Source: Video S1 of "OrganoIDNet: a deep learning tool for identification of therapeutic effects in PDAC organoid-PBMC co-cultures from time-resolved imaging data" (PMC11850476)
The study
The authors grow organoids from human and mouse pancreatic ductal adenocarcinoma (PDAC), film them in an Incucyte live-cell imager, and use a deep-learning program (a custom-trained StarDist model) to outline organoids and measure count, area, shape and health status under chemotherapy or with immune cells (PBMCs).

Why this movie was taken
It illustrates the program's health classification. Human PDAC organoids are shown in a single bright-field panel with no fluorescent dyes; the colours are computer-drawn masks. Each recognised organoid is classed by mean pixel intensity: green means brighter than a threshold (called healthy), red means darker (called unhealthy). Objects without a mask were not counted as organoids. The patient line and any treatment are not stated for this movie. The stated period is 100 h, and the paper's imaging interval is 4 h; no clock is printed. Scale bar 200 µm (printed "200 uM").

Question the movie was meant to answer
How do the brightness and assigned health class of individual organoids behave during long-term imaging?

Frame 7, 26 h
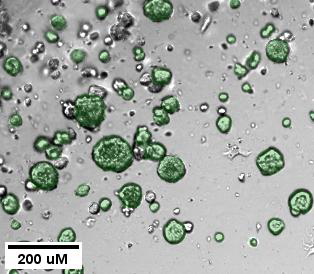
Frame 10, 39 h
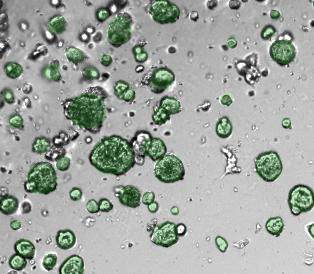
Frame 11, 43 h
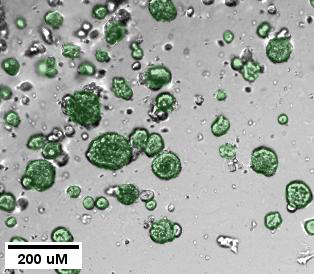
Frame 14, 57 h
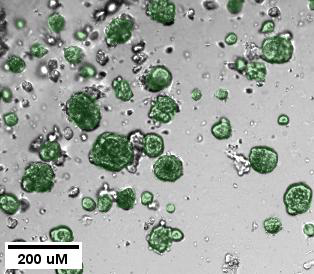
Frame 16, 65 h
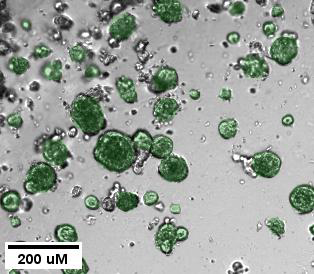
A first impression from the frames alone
One lobe switches repeatedly between a smooth and a refractile, granular state. The lobe is rough at 30-39 h, smooth at 43-52 h, rough at 57 h, smooth at 61-70 h, granular at 74 h, under a smooth shared outline at 78 h, and granular again from 83 h, with a partly rounded outline at 91 h. The central organoid beside it keeps a stable, sharp edge throughout, so a field-wide focus change is unlikely. Repeated collective blebbing or cell rounding followed by recompaction is a possible cause. A failed recovery at the end would suggest a reserve that runs out. The 4 h sampling could hide faster cycling.

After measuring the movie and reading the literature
The switching lobe is mostly flickering computer paint
A bulge between two tumour organoids seems to alternate between smooth and grainy, but in all 17 frames scored the look follows whether the software painted it green; without the paint, one clear change remains near 43 hours and a decline from about 83 hours.

The decisive tests, raw unpainted frames, shorter intervals and z-stacks, cannot be run here, and one measurement goes partly against my reading, as set out below. This is one lobe in one movie.

The lobe lies between the large central organoid and a smaller partner. On screen it alternates between smooth and refractile. But the movie is not raw bright field: recognised objects carry a translucent colour layer that dims red and blue and adds about 36 grey levels of green. In 17 of 17 frames the reader's state matches whether the lobe is painted, and all six switches are paint switches.

I removed the tint and aligned the frames. From frame 11 to 19 a rounded, dark-rimmed, grainy lobe persists, painted or not. Swapping the tint swaps the look: frames 13, 15 and 19 look grainy when untinted, and frames 14 and 18 look smooth when tinted (judged by eye). Texture does not differ significantly between painted and unpainted frames, and neighbouring frames are as similar across a switch as without one. Few frames were available, and the fine-texture measure detected a visible break-up elsewhere only weakly, so these nulls are modest evidence.

Against this, when the same pixels are compared without a paint seam, contrast is higher in all three gap frames tested, slightly in 14 and 20 and by about 35% in 18. The neighbouring partner shows single-frame swings as large. The lobe may tilt, shift focus or loosen slightly, and that may tip the segmenter; the cause of the drop-outs is untested. I put the overlay as main cause at about 85%, and real repeated recompaction at about 5%.

Two changes survive without paint. Bright beads vanish at 39-43 h, from 0.29 of the upper lobe to 0.08 and then 0; compaction and a change of plane cannot be separated. From about 83 h the upper edge retreats, although the last radius values are noisy. One change and one decline do not make a cycle with a failing reserve.

A second object in the field also blinks, looking granular in both states. Mask flicker in the other four movies is not established: candidate counts are upper bounds, and those inspected in Video S4 were movement.

The paper says debris and disintegrated structures are not recognised, and its figures plot populations. The nearest opened paper, PMC11269565, reports that missed PDAC organoids tend to be jagged and less compact. Verdict: a display artefact over ordinary organoid changes; judge texture only on unmasked images.

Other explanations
1. Repeated blebbing or rounding then recompaction: about 5%. For: CV up in 3 of 3 gap frames, by about 35% in f18. Against: rim and body persist in f14 and f18, f13 resembles f14 more than f15, the partner shows single-frame swings as large. Power is low; needed tests (raw frames, 5-10 min interval, myosin reporters, ROCK inhibition) cannot be run here.
2. Slight tilt, rotation or local focus change causing the small texture rises and tipping the segmenter: about 30% as a contributor, compatible with the main explanation; no z-stack, untested. Whole-field sharpness 12.5-16.9 does not track switching.
3. Debris: a thin stalk below the lobe from f13 is seen in both mask states; it may add roughness, about 15% as a contributor, but does not alternate with the switching.
4. A reserve that runs out: under 3%. No recovery cycles are established, so there is nothing to fail.

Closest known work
Nearest opened: PMC11269565 (passages), PDAC organoid dataset tested with StarDist and Cellpose. Same: PDAC organoids missed by StarDist (normalised false negatives shown for two rows, the readable one mouse, 22.6-29.1% across the two algorithms); organoids missed by either method tend to be slightly smaller, less compact, more jagged and eccentric. Differs: error rates and shapes, not one object blinking or the overlay making it look smooth. What is left as new is only this instance, a display pitfall. PMC9645660 OrganoID (opened, passages): tracker allows missing or newly detected organoids between frames; different network. PMC6514079 (opened, passages): chicken intestinal organoids migrate, rotate and fuse; ROCK inhibition blocks fusion; no repeated switching in the passages read. PMC11850476 (source, opened). PMC10060271, PMC13534601, PMC10511042: abstracts only, not opened.

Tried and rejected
Whole-field focus change: does not track switching. Texture control on an organoid that visibly breaks up at f17-f18: hpSD rose only 19 to 24, so this metric detects break-up weakly and a null from it is weak; the bead loss at 39-43 h is the better positive control. Bright-fraction bumps at f14 and f18: depend on the blend value, replaced by CV, which does not depend on it where the pixels share one mask state. Gap counts in other movies: kept only as upper bounds. Searches on reversible compaction, fusion and recompaction returned no matching case in titles or abstracts.

